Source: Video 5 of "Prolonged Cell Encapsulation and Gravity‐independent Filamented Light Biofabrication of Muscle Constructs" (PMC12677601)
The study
The authors build a compact light printer that makes aligned, micro-filamented gelatin methacrylate hydrogels containing primary mouse myoblasts (Pax7-nGFP), print them during parabolic flights, and test resins meant for storing cells before printing.

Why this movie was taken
It belongs to the functional test of matured constructs. The opening card reads CoolResin, the resin with a hypothermic preservation solution, stored at 4 °C. Constructs had 7 days in expansion medium, then differentiation medium (10 days planned). Brightfield, no fluorescent marker shown; recorded at 60 fps by an external camera. The paper filmed constructs without stimulation and with 4 ms pulses, 1 V/mm along the fibre direction, at 1 or 5 Hz; title cards and labels separate the parts. Whether all conditions or a second resin appear is unsure. Scale bar 150 µm; no clock is seen in the frames checked, and playback speed is not stated.

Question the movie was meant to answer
Do the matured constructs move, with or without electrical pulses, and if so, where and with what timing?

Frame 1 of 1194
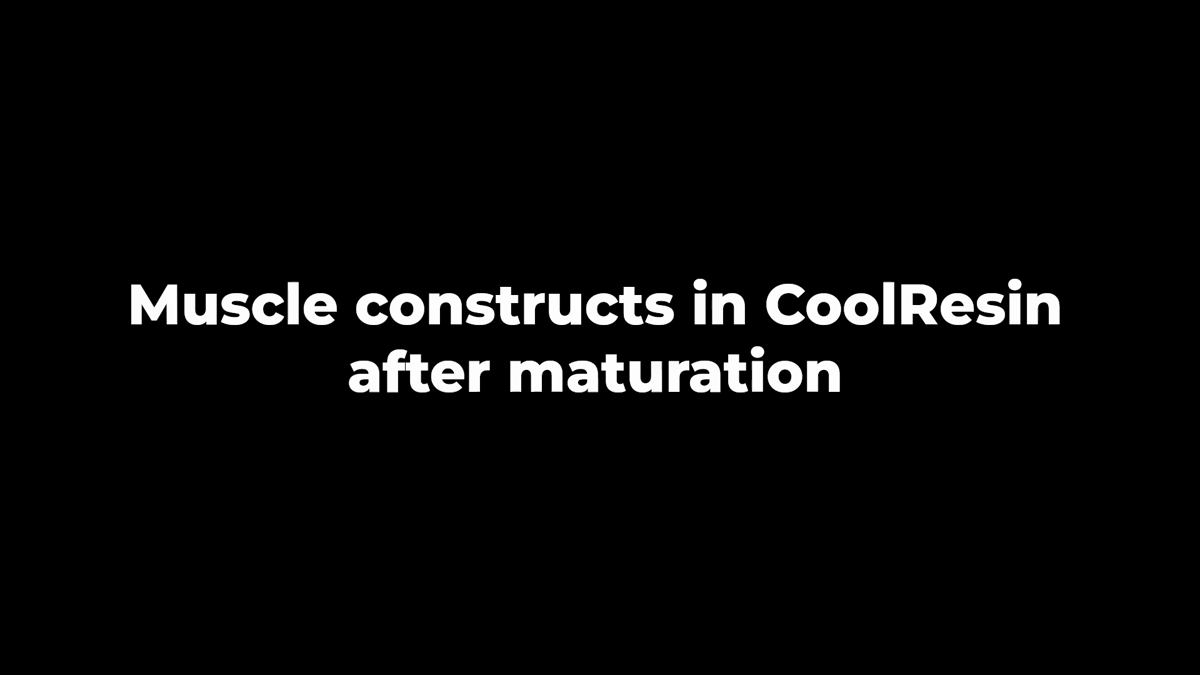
The system is engineered skeletal muscle: primary mouse myoblasts, descended from Pax7-expressing satellite cells, embedded in a gelatin methacrylate hydrogel whose aligned microfilaments guide them along one axis. In expansion medium such cells proliferate. In differentiation medium they normally leave the cell cycle, fuse into multinucleated myotubes and assemble sarcomeres.

In a mature myotube, depolarisation of the membrane opens the way for calcium release from the sarcoplasmic reticulum. Calcium binds troponin, myosin pulls on actin and the cell shortens, then relaxes as SERCA pumps the calcium back. These constructs have no motor nerve, so an electric pulse along the fibres can stand in for it, while immature myotubes in culture often also twitch spontaneously. The test therefore asks whether the whole chain from excitation to shortening works: movement locked to 1 or 5 Hz pulses would point to excitable, contractile myotubes, whereas unpaced movement would point to spontaneous activity. It also asks whether cells handled in a resin meant for cold storage keep this ability.

No tissue is visible yet. The opening card says only that the constructs are in CoolResin "after maturation", so their fusion, alignment and contractility remain to be shown.

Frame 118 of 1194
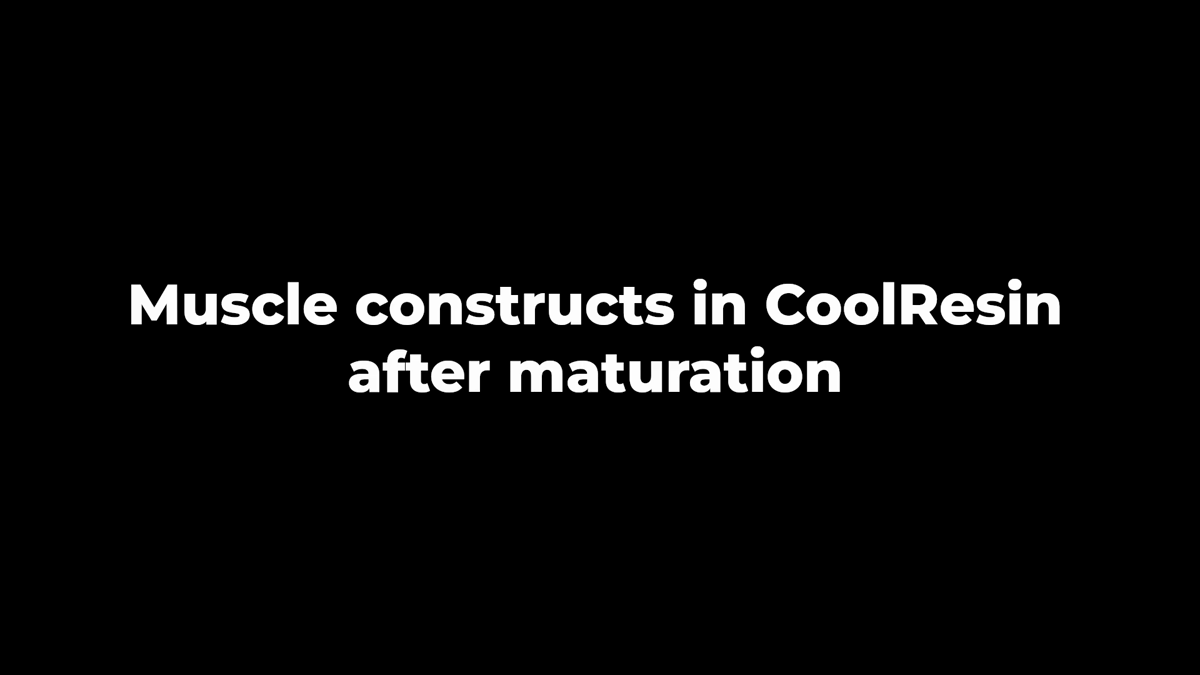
The muscle constructs are still out of view: the same opening card is shown throughout this interval, so the movie has not yet given any evidence about the myotubes, whether at rest, twitching spontaneously or following pulses. The absence of movement here says nothing about contractility, because no cells are being imaged.

The card's "after maturation" does set what the first tissue frames should be judged against. If the myoblasts came through handling in CoolResin and fused, the gel should hold long, parallel myotubes along the filament axis. An unstimulated recording would be the most useful baseline, since any spontaneous twitching has to be known before movement under 1 or 5 Hz pulses can be credited to the pacing.

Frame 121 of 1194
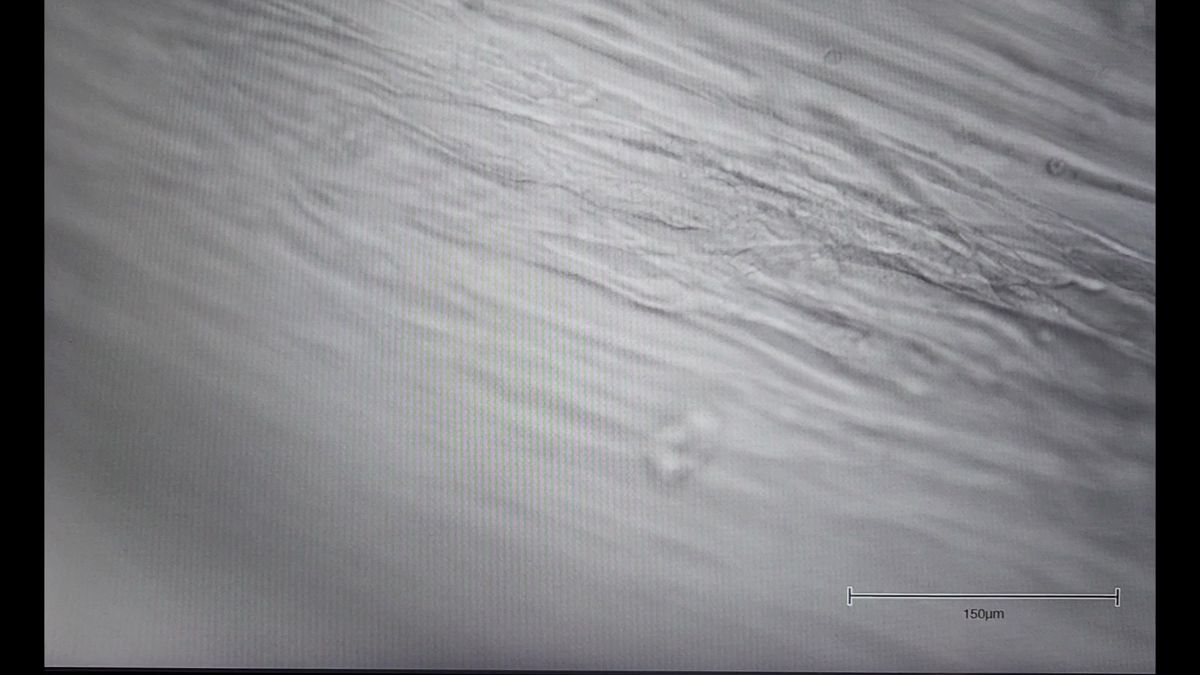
The muscle construct is now in view, and it is organised along one axis: slender, nearly parallel strands run across the gel, some traceable for a hundred micrometres or more. This is the arrangement expected if the microfilaments guided the myoblasts as they elongated and fused, and it would let the myotubes' pulls add up along one direction. Brightfield alone cannot cleanly separate myotubes from the gel's own filaments, however, and neither sarcomere striations nor multiple nuclei are resolved, so fusion remains probable rather than shown.

The most cell-like region is a rougher, wavy bundle with interlacing edges, probably myotubes packed together in the focal plane. A few rounded bodies beside the strands could be unfused or dying cells, or debris.

The strands hold their positions over these few frames. That window is too short to exclude twitching, and no stimulation label is visible, so this serves as a resting reference.

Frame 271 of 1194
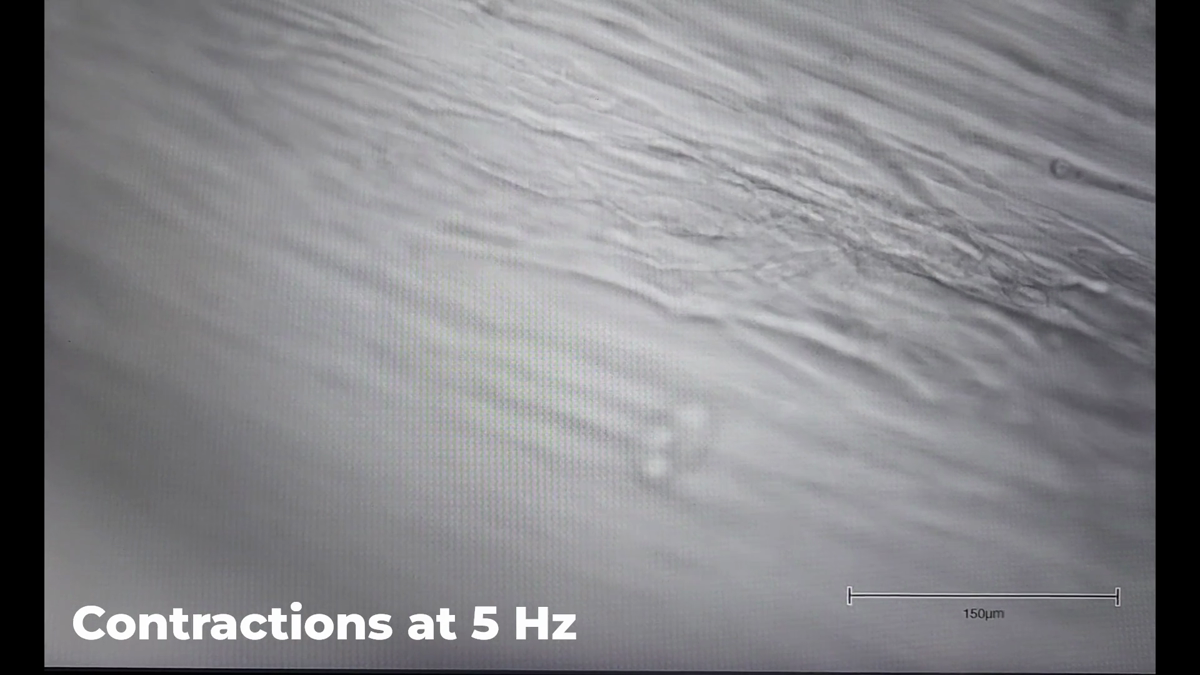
Unpaced myotubes twitch here, locally and fairly regularly. Under "Spontaneous contractions", the paired rounded bodies are tugged 8–12 µm along the fibre axis, away from the single far cell, six times (about frames 131, 155, 179, 201, 227 and 253), returning to the same rest position each time. The companion recording labelled 1 Hz twitches every 30 frames, so 30 frames are probably about one second and these pulls come every 0.8 s or so. Smaller pulls the opposite way fall between them, and around frame 165 a wider twitch moves the bundle too. Separate groups of myotubes, each firing by itself, would explain the opposing pulls. Other primary myotubes also fire and contract without neurons (PMC5095645).

At frame 263, just as the label becomes "Contractions at 5 Hz", much of the tissue shifts together toward the single cell: about 6 µm in the bundle, more than 10 µm farther from that cell, under 2 µm at the cell itself. A view or stage shift would be uniform, so this graded displacement fits broad shortening toward a better-held end, with strands also leaving the focal plane. A cut at the onset is not excluded.

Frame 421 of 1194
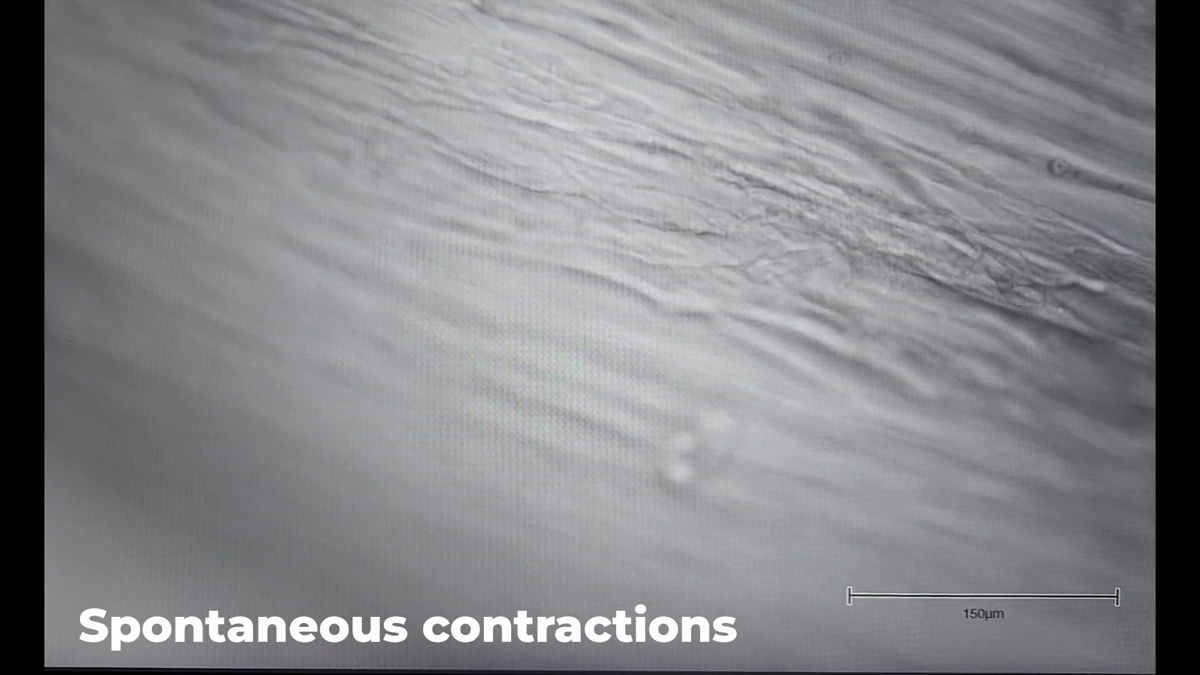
The myotubes now follow the pacing. The bundle and the strands above it move back and forth every 6 frames from about frame 263 to 391, a rhythm absent from the unpaced part. That is one-fifth of the 30-frame period in the companion 1 Hz recording, as expected for 5 Hz if 30 frames are one second. The simplest reading is that each pulse depolarises enough myotubes to shorten this tissue once.

Not every region answers each pulse equally. The paired rounded bodies swing 10–15 µm mainly on every fourth pulse, with smaller swings midway between. Some myotubes may still be refractory, or short of releasable calcium, when the next pulse arrives. Between pulses the bundle does not return to its unpaced position but stays several micrometres shortened, so relaxation is incomplete after 200 ms, as in an unfused tetanus.

The regular rhythm stops near frame 391, before the label changes back at frame 415. The tissue then relaxes in steps, with two further broad twitches near frames 408 and 420. At the end the paired bodies are about 8 µm from rest, at the peak of the second twitch, under "Spontaneous contractions". Pulses therefore probably ended before the label did.

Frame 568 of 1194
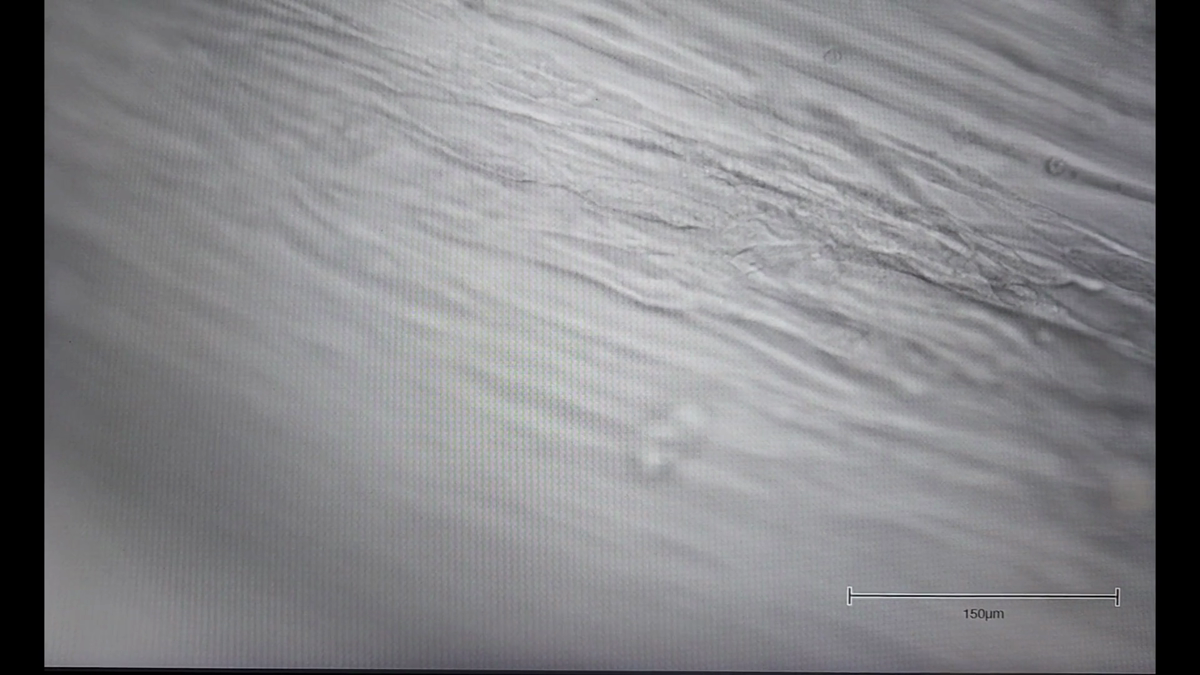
With the pulses gone, the muscle relaxes and returns to its own rhythm. The paired rounded bodies, about 8 µm out at the start, fall back to rest within two frames, and the lower strands become distinct again. They are then tugged away from the single far cell near frames 435, 463, 489, 515 and 543, mostly by about 8 µm and about 4 µm the last time, with pulls of 4–8 µm the opposite way near 449, 481, 511 and 533. The spacing of 26–28 frames, about 0.9 s if 30 frames are one second, is close to that before pacing.

Each pull lasts only about 4–8 frames and the bodies regain the same position afterwards, which is what shortening followed by calcium clearance should give. The single cell moves no more than about 2 µm, so the force remains local. The bundle, held several micrometres away during pacing, settles within 1–2 µm of its original unpaced position. That supports pacing-dependent, incompletely relaxed tension rather than permanent deformation.

As the interval ends the bodies make another 8 µm pull, just as the label disappears. Its size and timing match the spontaneous series.

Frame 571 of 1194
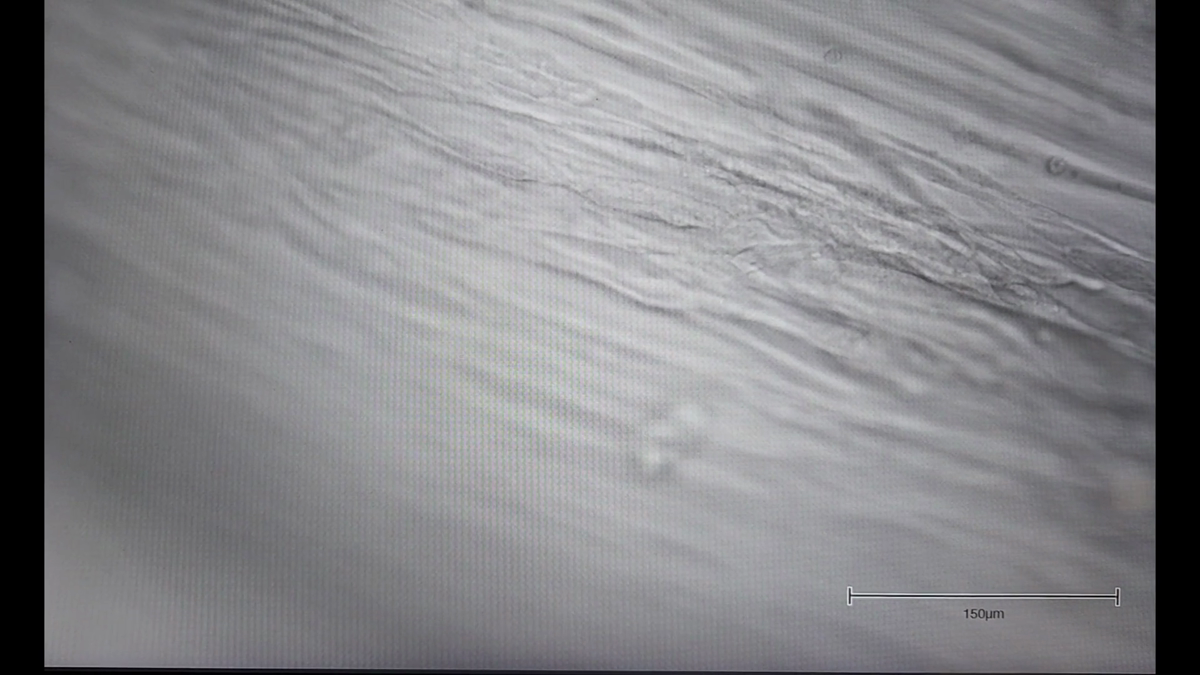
The myotubes near the paired bodies are held in the shortened phase of a pull. The bodies stay about 8 µm from rest, away from the single far cell, and change by well under a micrometre over these frames, while the bundle, its interlacing edges and the parallel strands keep their places.

If 30 frames are one second, this covers about 100 ms. Earlier spontaneous pulls also paused near their peak for a few frames before the tissue came back, so a brief plateau is expected while myosin cross-bridges are attached and calcium has not yet been cleared. The displacement is therefore better read as the top of a local contraction than as a new resting position.

No condition label is shown, but the pull falls about 27 frames after the previous one, which matches the unpaced rhythm and not a response to every 5 Hz pulse. The bundle's stillness shows how local the contraction is.

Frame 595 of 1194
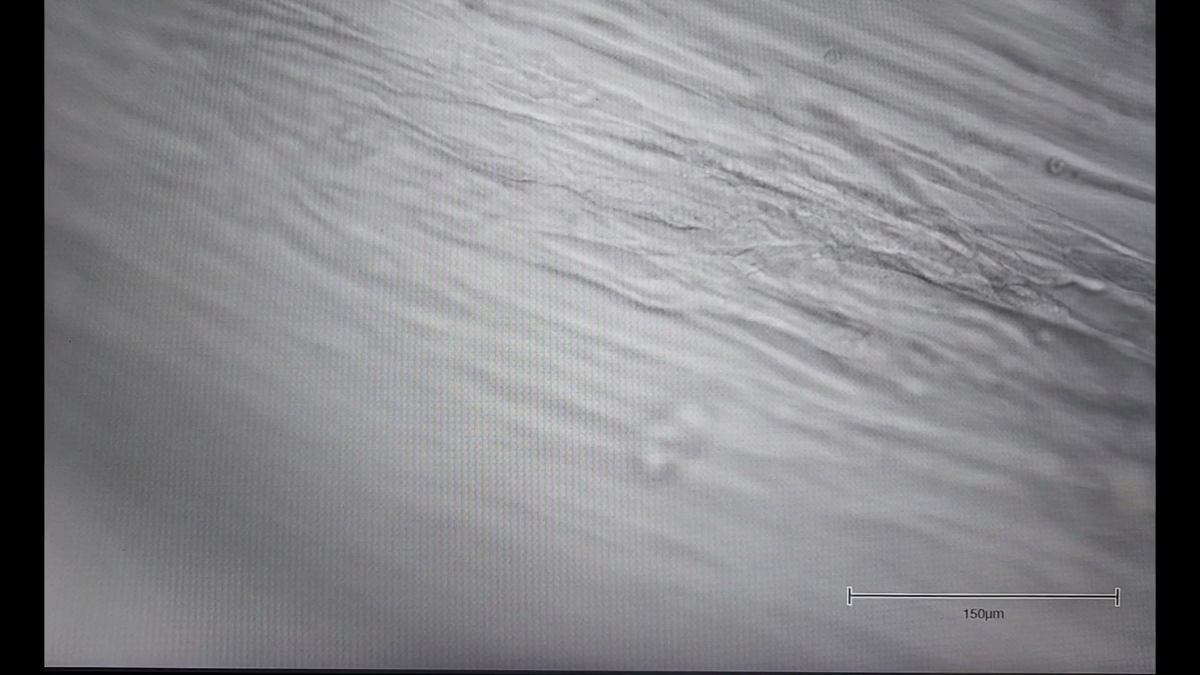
The local contraction ends, a weaker opposing one follows, and a new pull begins. The paired rounded bodies return from about 8 µm out to near rest within two frames, overshoot by about 3.5 µm toward the single far cell, and are back at rest by frame 579. They then hold still, within a few tenths of a micrometre, until the last frames, when they are pulled 7–8 µm away again. The single cell stays within about a micrometre and the bundle moves little, so neither a cut nor a whole-view shift fits.

The position held through the middle is the relaxed state, the same one seen between earlier spontaneous pulls. The overshoot is probably another group of myotubes shortening on the opposite side, because it has the size and direction of the earlier opposing pulls; elastic recoil alone is less likely to hold for two or three frames.

The two pulls are about 24–26 frames apart, roughly 0.8 s if 30 frames are one second. That matches the spontaneous rhythm, and no 5 Hz oscillation is present. Although no label is shown, this is most likely continuing unpaced activity.

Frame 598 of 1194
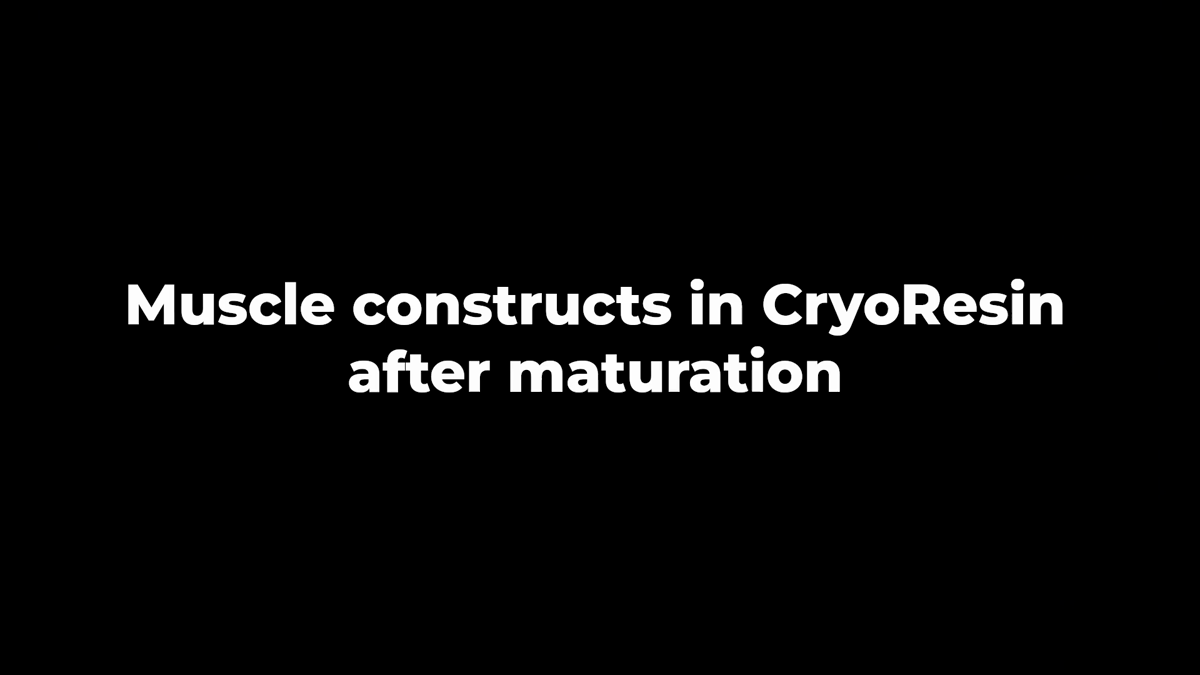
The CoolResin muscle leaves view in the middle of another local pull, so its relaxation cannot be followed. That part showed both behaviours the test asks about: repeated local twitches without pacing, roughly every 0.8–0.9 s, and tissue movement at the pulse rate, on a sustained shortening, during the 5 Hz part.

The card now names CryoResin, so a second resin is being tested. The name suggests frozen storage with a cryoprotectant, though the card does not say so. The stress would then differ: chilling at 4 °C slows ion pumps and metabolism, whereas freezing and thawing can add ice damage and osmotic shock to membranes. Myoblasts that survived would still have to proliferate, align and fuse before they could contract.

No CryoResin tissue is visible yet, so the card says nothing about survival or contractility. The useful evidence will be parallel, myotube-like strands and repeated local shortening, ideally with an unpaced baseline.

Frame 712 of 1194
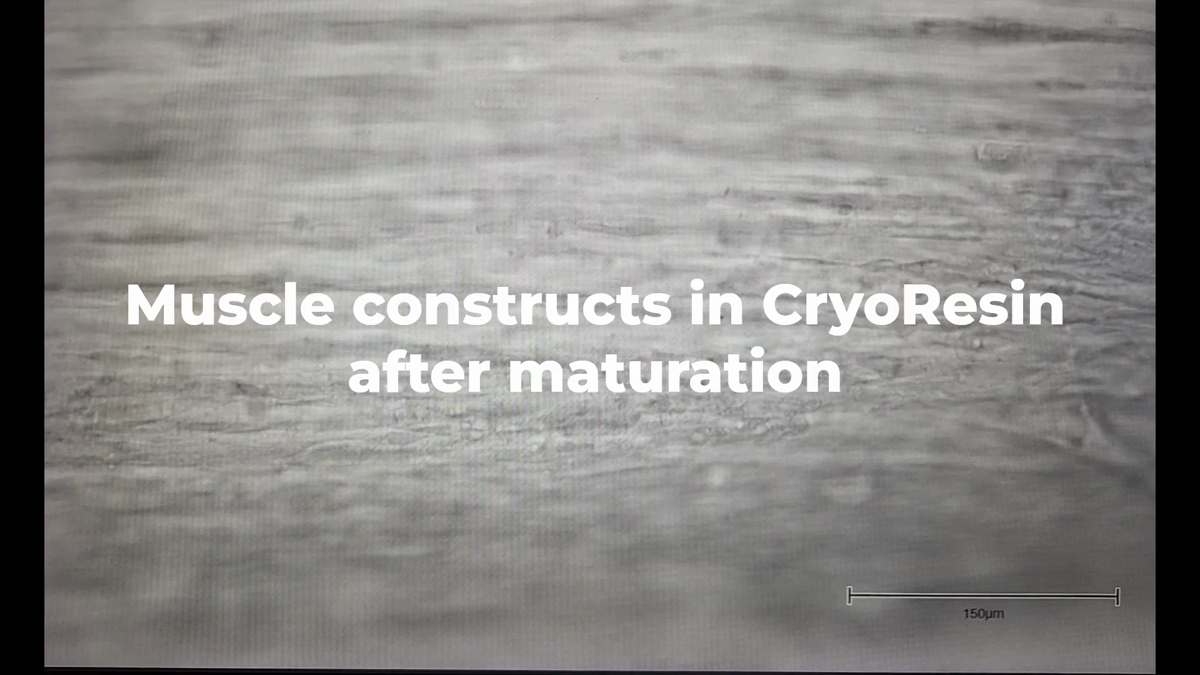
The CryoResin construct comes into view with its tissue organised along one axis: parallel strands cross most of the field, and in the focal plane a broad band of fine, wavy, granular strands runs along the same direction. This is what would be expected if enough myoblasts came through handling in this resin to proliferate, align along the microfilaments and probably fuse. Brightfield still cannot separate myotubes from gel filaments, and no striations or nuclei are resolved, so viability and fusion are inferred.

The rough texture is spread more widely here than in the CoolResin field, where one wavy bundle stood out. That could mean more evenly distributed cells, but a different focal depth or choice of field would do the same, so it does not rank the resins.

Only one moment of this tissue has been seen, with the title still over it and no stimulation label. It gives a starting position for judging movement, not evidence of contraction or rest.

